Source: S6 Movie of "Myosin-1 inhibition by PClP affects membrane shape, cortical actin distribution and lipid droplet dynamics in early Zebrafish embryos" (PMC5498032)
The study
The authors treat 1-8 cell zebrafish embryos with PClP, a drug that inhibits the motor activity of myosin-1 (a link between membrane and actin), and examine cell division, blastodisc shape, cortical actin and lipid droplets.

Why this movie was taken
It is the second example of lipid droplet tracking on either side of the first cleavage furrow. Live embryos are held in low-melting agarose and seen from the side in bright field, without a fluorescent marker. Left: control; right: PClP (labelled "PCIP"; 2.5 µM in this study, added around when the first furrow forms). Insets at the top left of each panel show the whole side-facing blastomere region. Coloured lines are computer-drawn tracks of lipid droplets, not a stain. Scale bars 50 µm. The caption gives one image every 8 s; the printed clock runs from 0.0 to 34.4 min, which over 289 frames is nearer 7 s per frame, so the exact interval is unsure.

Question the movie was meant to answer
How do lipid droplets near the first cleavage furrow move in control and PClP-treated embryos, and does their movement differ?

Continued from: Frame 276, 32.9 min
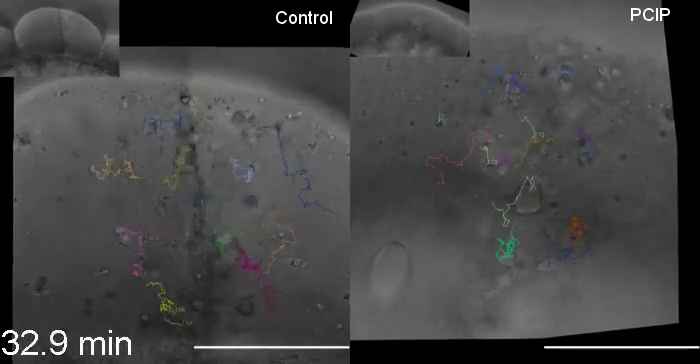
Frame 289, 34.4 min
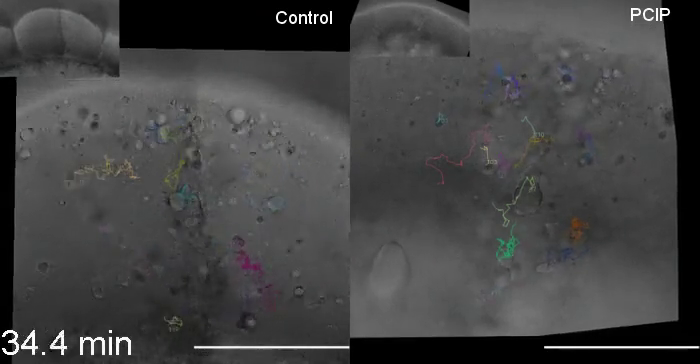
Control droplets beside the older boundary now move away from it, reversing the earlier approach. In the blastomere away from the label, one near the boundary travels roughly 9-10 µm outward and surfaceward, mostly in the first minute, while another track extends about 7-8 µm outward. Their shared outward heading suggests local flow, but active transport of single droplets remains possible. In the inset the flanking clefts look shallower by the end, and one flank of the central pair turns straighter and more angular. The new daughter cells are probably beginning to press together after their rounding.

Across the boundary, a pale body goes from oval to bent to bilobed, then looks like a compact ring. Zebrafish lipid droplets become irregular and change shape quickly in their active state (PMC4650301), so a single large droplet could do this; two abutting droplets or a soft yolk inclusion would look similar, and refocusing prevents calling it fusion. Superficial rings mostly sharpen in place.

In the PClP embryo, tracks gain almost nothing. The dome stays smooth, with neither the earlier flank steps nor a boundary replacing them in view. Its late transport is weaker here, but two embryos with unmatched stages cannot establish a drug effect.

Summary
The early zebrafish embryo divides by furrowing its yolk-poor blastodisc; daughter cells round up, then press together. Lipid droplets report cytoplasmic movement, though drift, flow and motor pulling are hard to separate. The PClP embryo begins with an open cleft. Its droplets move inward and yolkward at about 0.1 µm/s by 1.1 min, stall by 3.9, rise partly around 8.0 and approach the furrow again by 10.9. The cleft nearly closes by 15.3 min, mostly between 11.7 and 13.2, briefly showing a thin apposed boundary. The cap then domes, and from about 18.5 min shallow steps mark weak new furrows on its flanks; they fade by 30-31 min. The control has a straight boundary between apposed blastomeres from the start. The dip above it deepens by 2.8 min and transiently near 13. Flanking clefts, probably the third cleavage, appear by 15.4 min and deepen; its cells stay rounded until they begin to flatten together at the end. Its droplets approach the boundary at 8-11 min, are quiet at 16.5-24 and travel farther at 28.6-34.4. Refocusing and realignment explain many vanished droplets.

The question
The movie answers this partly. Droplets move irregularly in both embryos, with short spells of shared direction. The PClP embryo has earlier, more aligned movement (1.1-2.8 min) and longer inward paths while its cleft closes (6.8 to 15.3 min), then mostly compact tracks (22.3 to 34.4). The control starts with local jitter, but its droplets also approach the plane (10.9) and later move away (34.4). The pattern and timing therefore differ, but approach to the furrow is not unique to PClP. Another movie of the study shows droplets clustered under a flattened PClP furrow; here changing focus prevents a reliable count. With one embryo per condition and stages not matched precisely, the difference cannot be attributed to myosin-1 inhibition.

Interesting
1. PClP furrows seem to start but not last. The first cleft closes with only a brief boundary in view (12-14 min), and the flank steps appear within about 3 min of the control's new clefts, stay shallow and flatten away. Confidence is moderate for the shapes, low for failed division, because membranes may be tilted or out of focus. A membrane reporter with three-dimensional imaging and drug washout would test this.

2. Ringed droplets line the control boundary, mostly on one side (clearest at 21.9-22.3 min). They could be held by cortical actin or delivered there. Confidence is moderate for their position, low for active gathering. Labelled droplets imaged in depth, with acute actin or microtubule disruption, could distinguish these.

3. Control droplets are irregular and mobile before the new clefts, rounder and quiet while these deepen, then mobile again. This resembles the active and inactive states known in zebrafish, which are only weakly tied to cleavage (PMC4650301). Confidence is low to moderate, since focus also changes. Measuring droplet circularity and displacement against furrow timing, with and without PClP, would test it.

